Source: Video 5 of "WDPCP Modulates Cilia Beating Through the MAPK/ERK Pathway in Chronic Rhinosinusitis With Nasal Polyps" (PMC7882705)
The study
The authors take primary human sinonasal epithelial cells (HSECs) from control subjects, grow them at an air-liquid interface (ALI) for about 14 days so that they form cilia, and test what the planar cell polarity protein WDPCP and the MAPK/ERK pathway do in ciliated cells.

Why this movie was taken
It belongs to a set of three of ALI cultures: control (Video 3), WDPCP siRNA (Video 4) and cells treated with U0126, an inhibitor of the MAPK/ERK pathway (this one; 10 µM is the dose given in the methods). Beating was examined on Day 14. Single greyscale panel, 640 x 480 pixels; no fluorescent marker is described for these recordings, and no labels, clock or scale bar are visible in the frames supplied. The methods give a high-speed camera at 100 frames per second, 15 s recordings and a room at 25°C; whether this 256-frame file keeps that frame rate is not stated. Pixel size and microscope optics are not given.

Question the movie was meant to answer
How do the cilia move in cultures treated with U0126, and does this differ from untreated cultures?

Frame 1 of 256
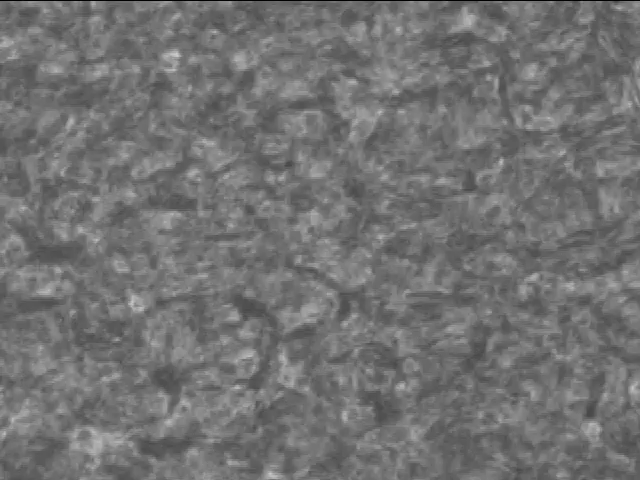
This is a sheet of human sinonasal epithelium, grown with its apical surface exposed to air so that basal progenitors can differentiate into multiciliated and secretory cells. In the mature airway, each multiciliated cell carries a few hundred motile cilia. Axonemal dyneins burn ATP to slide the microtubule doublets, bending each cilium through a power and a recovery stroke, typically around ten times per second and slower at room temperature. Planar cell polarity proteins help align the basal bodies so that neighbouring strokes push mucus the same way. WDPCP is needed to build many cilia, though its role in airway cilia is less settled: the tracheal cilia of one Wdpcp mutant mouse beat normally (PMC3841097). U0126 blocks MEK1/2, the kinases that activate ERK, so the culture tests whether ciliary motion depends on that pathway, through cilia formation or the beat itself.

The epithelium appears confluent, seen apparently from above: a fine, mottled relief, probably from cilia tips and apical membranes refracting light, fills the field without a large bare gap. Smoother, darker branching seams separate some rough patches and may be cell borders, furrows or poorly ciliated surface. Individual cilia are not resolved, so the frame establishes neither their density nor their length. Nor can one still show whether they beat; that requires seeing the texture change between frames.

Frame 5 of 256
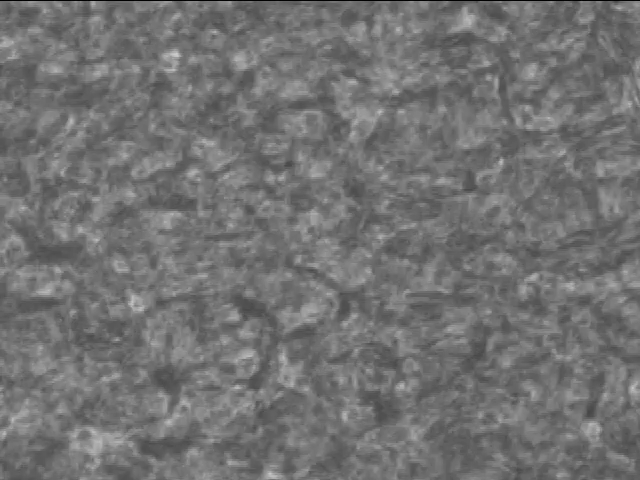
The epithelium shows no clear ciliary stroke over these four frame steps: the rough apical patches and the smoother seams between them keep their shape and place, and even the area that changed most shows only faint flicker. The stable seams fit fixed relief of the cell sheet, such as borders or furrows, rather than mucus being carried across it.

If the file keeps 100 frames per second, this is about 40 ms. Airway cilia beating at 5 to 10 Hz would cover roughly a fifth to two fifths of a cycle in that time, so a vigorous, dense ciliary field should probably have altered the texture. The cilia may be sparse, short, slow or still, or out of focus, and video compression can hide small movements. Such a short stretch cannot separate these possibilities, or tie the stillness to MEK/ERK inhibition; that needs several beat periods and the control culture.

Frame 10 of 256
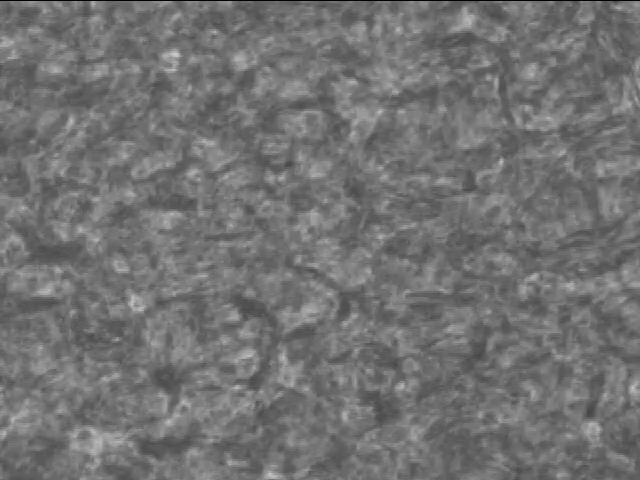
The epithelium shows its first local change, though not yet a stroke. One small patch beside a bright round spot, beyond the open side of the fork, brightens between frames 5 and 10 and changes over twice as much as most of the sheet. The rough apical patches and branching seams elsewhere keep their form and place. Such a brightening could be a few cilia tilting together, but one rise cannot yet be told from compression noise. Nothing is carried across the surface, so there is no sign here of the mucus or fluid transport that coordinated beating would drive.

If the file runs at 100 frames per second, nine steps have now passed, about 90 ms, or roughly half to nearly all of a cycle at 5 to 10 Hz. A dense field of cilia beating at that rate with full amplitude should have passed through clearly different positions across the sheet, so that state now looks less likely. Scattered or low-amplitude beating remains possible, as do few or short cilia. Whether MEK/ERK inhibition is responsible cannot be judged from this culture alone.

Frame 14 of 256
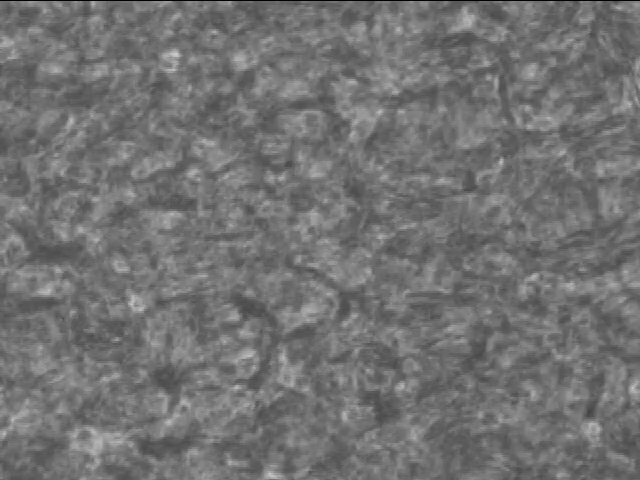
Two small parts of the epithelium now change out of step with each other. The patch beyond the open side of the fork passes its brightest point near frame 11 and dims, while a spot beside the fine parallel streaks, far from the fork, is still brightening. Opposite changes at the same moment argue against a lamp or exposure change and would fit separate groups of cilia at different points in their stroke, although neither has yet repeated. The forked seam, the rough patches along it and the bright spots hold their outlines, and no wave crosses the sheet.

If the file runs at 100 frames per second, thirteen steps now span about 130 ms, a full cycle for any cilium beating at roughly 8 Hz or faster. Dense, full-amplitude beating at that rate over the whole sheet is hard to reconcile with so steady a surface. Slower beating is not excluded: at 3 Hz only about two fifths of a cycle would have passed. Most of the sheet looks still, and that cannot distinguish cilia that are present but barely moving from cells that built few or short ones, two different ways in which MEK/ERK inhibition might act.

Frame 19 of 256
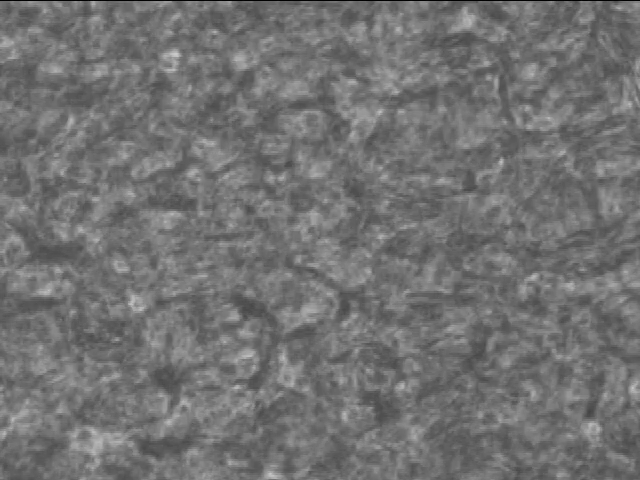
A few parts of the epithelium keep changing, now including a cell next to the fork. The spot beside the parallel streaks reaches its brightest near frame 16 and dims by frame 19, and fine points in the rounded unit beside the stem of the fork brighten to a peak near frame 18. These places change about twice as much as most of the sheet, so plain compression noise is becoming a weaker explanation, and weakly moving cilia a better one. The forked seam and the cell patches it borders hold their form, and nothing drifts over the apical surface.

If the file runs at 100 frames per second, eighteen steps now span about 180 ms, a full cycle at 5 to 6 Hz and just over half a cycle at 3 Hz. Even cilia that slow should have swung from one side of their stroke to the other, so widespread, full-amplitude beating now looks unlikely down to about 3 Hz. Scattered, small-amplitude beating remains possible and needs repeated cycles to confirm. A lower true frame rate would lengthen the time watched, but it could also alias a beat.

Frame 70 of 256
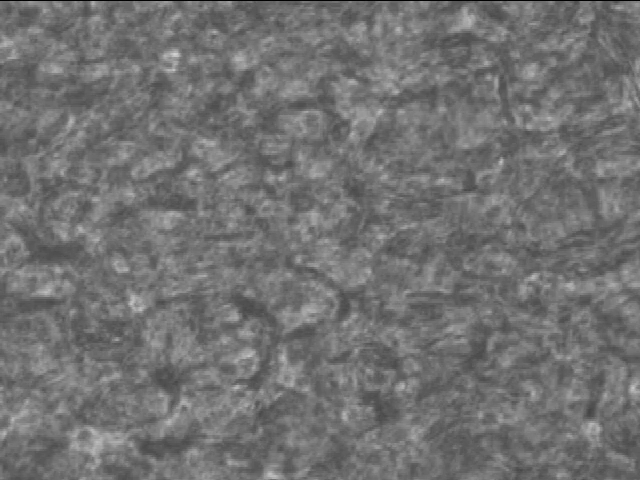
A few small groups of cilia are probably beating, weakly and each at its own pace, while most of the epithelium stays still. The spot beside the parallel streaks brightens near frames 34, 52 and 70, about every 18 frames. The patch beyond the open side of the fork brightens near frames 33 and 56, about every 23. Two different, locally kept periods are what independent dynein-driven oscillators would give; a lamp would pulse the whole field together, and neither period matches the encoder's 30-frame refresh. Within the patch beyond the fork the bright crest also slides across in the same direction each time, as a stroke or a very short phase wave would. The sheet itself has neither shifted nor contracted.

At 100 frames per second these periods are roughly 5.5 and 4.3 Hz, within the range reported for human nasal cultures at room temperature (2 to 5 Hz, PMC12193728) or close to it. The record now spans about 0.7 s, so widespread, large-amplitude beating is less likely still. Nothing in focus is swept along, although clear fluid without debris could flow unseen. Why so little of the sheet moves, and whether MEK/ERK inhibition is involved, needs the control.

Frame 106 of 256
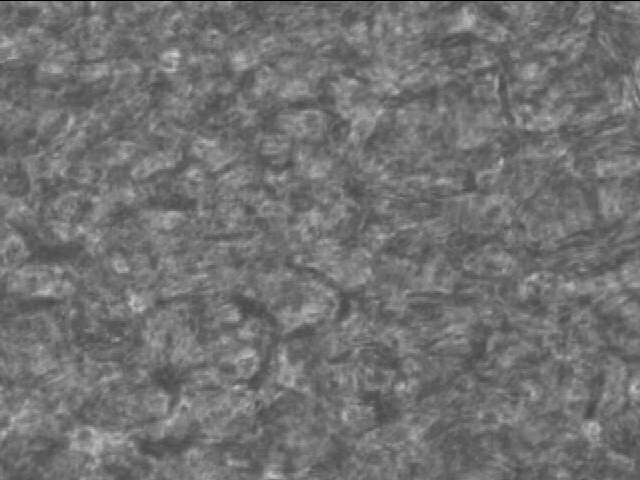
The weak local beating continues, and it is present beside the fork as well. The rounded unit next to the fork's stem brightens near frames 71, 88 and 104, about every 17 frames, the spot beside the streaks near 70 and 89, and the patch beyond the fork near 80 and 103. In that last patch a crest again sweeps from one side to the other. In the unit beside the stem the phase runs roughly the opposite way, so these groups share neither frequency nor direction. Between them the sheet is steady: the forked seam, most rough patches and the bright spots keep their form and place, and no wave links one active patch to the next.

At 100 frames per second the record now covers about 1.05 s and the three places beat at roughly 5.7, 5.4 and 4.3 Hz. The axonemal oscillator therefore probably runs in these cells, and what is lacking is extent, amplitude or coordination. Surface transport is not seen, as expected if scattered groups push in different directions. MEK/ERK inhibition could limit cilia formation or weaken the stroke, but this view does not show which, or whether the drug is the cause.

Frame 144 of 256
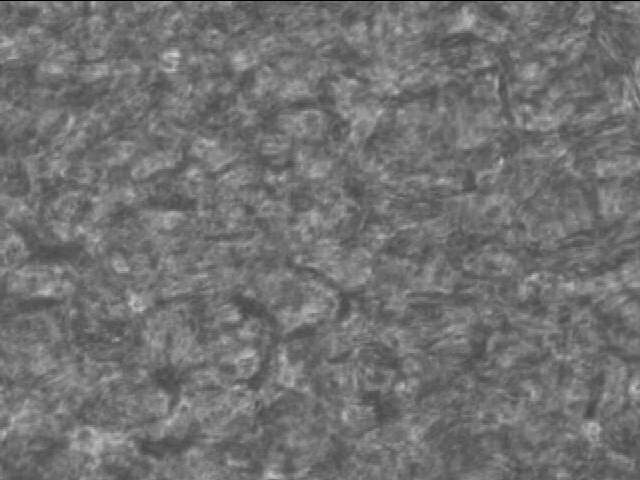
Rhythmic motion becomes clearer at the foot of the fork's stem, where the apical surface brightens near frames 107, 123 and 143 and the crest begins to move across the patch from cycle to cycle. More cilia there may be coming into step, or into focus. The other active places carry on: the spot beside the streaks pulses near frames 108 and 127, at about its greatest strength, and the patch beyond the fork near frame 125. The changes are only a few grey levels, too small to notice between two still frames. The rest of the sheet neither beats detectably, contracts nor drifts.

At 100 frames per second the record now covers about 1.4 s, and the rhythm at the foot of the stem lies near 5 to 6 Hz. Following the surface at single-frame steps would show a large 5 to 10 Hz stroke plainly if that rate holds, so what remains is beating of low amplitude, or beating seen out of focus, in a few small patches. The quiet majority could be non-ciliated or secretory cells, cells with short cilia or cilia that barely bend, and the difference cannot yet be assigned to MEK/ERK inhibition.

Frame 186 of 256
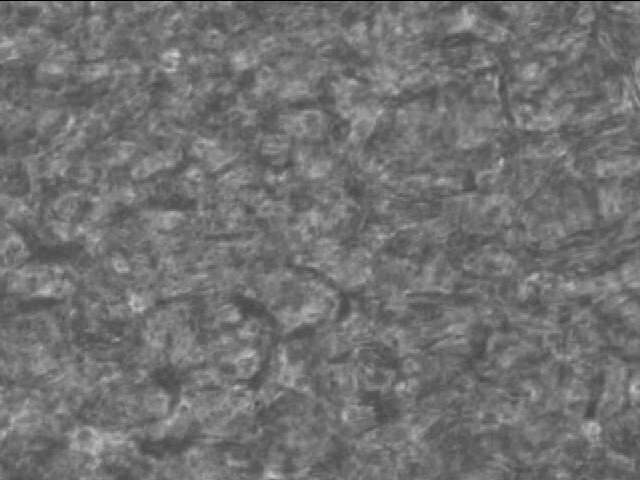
One group of cilia weakens while others keep beating. At the spot beside the parallel streaks the pulses near frames 147, 165 and 182 fall to less than half their earlier strength, yet the patch beyond the fork still brightens strongly near frames 150 and 172, and the foot of the stem near 163 and 184. A change of lamp or of focus over the whole field would probably have dimmed them all, so the loss is local: those cilia may have lost amplitude or slipped out of phase with one another, or tilted slightly out of view. At the foot of the stem the crest now travels steadily across the patch, in the direction opposite to that in the patch beyond the fork.

At 100 frames per second, the record now covers about 1.85 s. Separate patches that keep their own frequency and direction fit multiciliated cells working without shared alignment, although neighbouring strokes in young cultures are often poorly aligned anyway. The forked seam and bright spots still match frame 144 and nothing is carried past them. Blaming MEK/ERK inhibition for the small active area still requires the untreated culture.

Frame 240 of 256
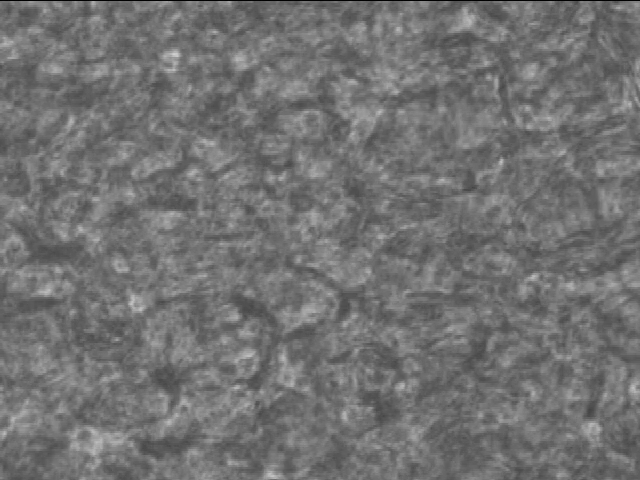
Scattered weak beating persists through this interval. The patch beyond the fork brightens near frames 195 and 218, a patch past the foot of the stem near 189, 210 and 230, and the unit beside the stem near 191, 209 and 226, each close to its earlier rhythm. The spot beside the streaks still pulses, near frames 200, 219 and 237, at about a third of its best strength. The active patches have not obviously spread, and most of the sheet remains without detectable rhythm. The forked seam and bright spots match frame 186, and nothing is carried past them.

At 100 frames per second the record now covers about 2.4 s. The sheet stays continuous, without obvious rounded or detaching cells, which argues against gross cell loss as the reason for the small active area, though not against subtler toxicity. Steady rhythms for more than two seconds also suggest that ATP suffices for dyneins in these cells. If U0126 was present during differentiation, it could have limited how many cells formed cilia; if added later, a weakened beat would be likelier. The timing is not given here, so both remain guesses.

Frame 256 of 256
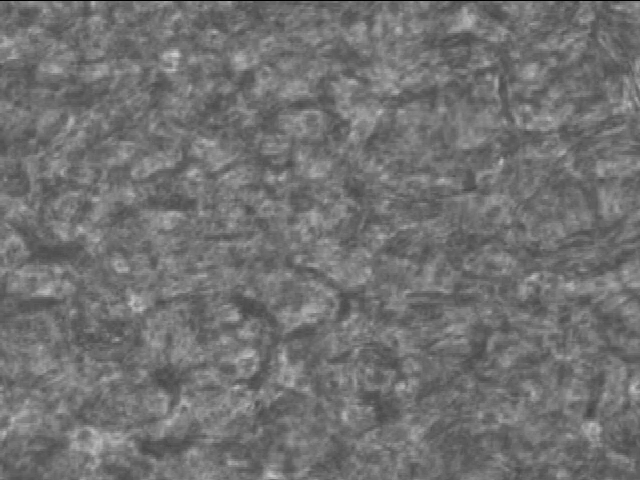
The epithelium ends the recording with a few small patches still moving and the rest of the sheet still. The patch beyond the fork brightens once more near frame 242, and the unit beside the fork's stem near frame 243; these sixteen frames hold less than one full cycle at 5 Hz. The forked seam and the bright spots hold from frame 240 to 256, and nothing is carried over the apical surface.

At 100 frames per second the whole record lasts about 2.55 s, over 12 cycles at 5 Hz. This U0126-treated sheet therefore most likely had weak, rhythmic beating in scattered patches and lacked widespread, large-amplitude strokes in this view. Sparse beating moves mucus poorly: in human bronchial cultures the area over which surface fluid is transported grows with the density of active ciliated cells (PMC5799192). Compression and limited focus may still hide part of the motion.

Whether MEK/ERK inhibition left too few or short cilia, or formed cilia that barely bend, would need cilia staining and the time of drug addition. Attributing the sparse beating to the drug needs the control movie and repeat fields, since uneven differentiation could also give a quiet area.

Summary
Multiciliated cells move mucus when axonemal dyneins bend hundreds of cilia in rhythm. This culture tests whether that motion withstands blocking of MEK1/2, and so of ERK. From frame 1 to 256 (about 2.55 s if the file keeps 100 frames per second), the epithelium stayed confluent and in place. Its forked seam, cell patches and bright spots did not move, with no visible transport.

Within that still sheet, scattered small patches pulse weakly: beside the fork's stem and at its foot, beyond its open side, and beside the parallel streaks. The clearest occupy about 2 to 4% of the field, and roughly half of their area lies around the fork. Each patch sampled keeps its own frequency, from 4.0 to 5.7 Hz at 100 frames per second. One brightens about every 23 frames from frame 11 to 242, another about every 18. Steady surface between them and their differing periods argue against lamp flicker, vibration or the 30-frame compression cycle, so these are probably groups of beating cilia.

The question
Cilia in this U0126-treated sheet beat weakly, rhythmically and in scattered patches, without large strokes or a wave crossing the sheet. The frequencies fit human nasal cilia at room temperature: 2 to 5 Hz in one set of cultures, against 5 to 17 Hz at 37°C (PMC12193728). Measured the same way, fresh control mucosa (Video 1) shows far stronger motion, so large strokes would have been seen.

The ALI movies do not show a loss caused by U0126. Control Video 3 has one faint patch near 5 Hz, under 0.1% of its field, less than the treated sheet; the WDPCP siRNA culture (Video 4) has about 1%, at 4 to 6 Hz. But the control image has about 2.4 times less contrast, enough to hide beating as weak as this. With one field per condition, Videos 3 and 5 cannot rank the two cultures.

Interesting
First, frequency looks ordinary while amplitude and extent are low. U0126 may leave the dynein oscillator running but reduce ciliated cells or stroke size; a young Day 14 culture, focus or compression would look alike. I am fairly confident of the beating and unsure of the cause. Frequency maps of raw recordings over many fields, plus acetylated tubulin staining, would test this.

Second, in two patches a bright crest crosses the patch every cycle, in roughly opposite directions. This could be the stroke itself or a very short phase wave, and suggests that neighbouring groups are not aligned. Confidence is moderate for the motion and low for misaligned polarity. Basal-foot orientation and bead tracking would tell.

Third, the spot beside the fixed parallel streaks loses over half its pulse strength after about frame 130, while other patches do not. If the streaks are mucus, its load might damp these cilia; loss of phase alignment could look the same. Confidence is low. The full 15 s recording, then washing and refilming, could separate these.

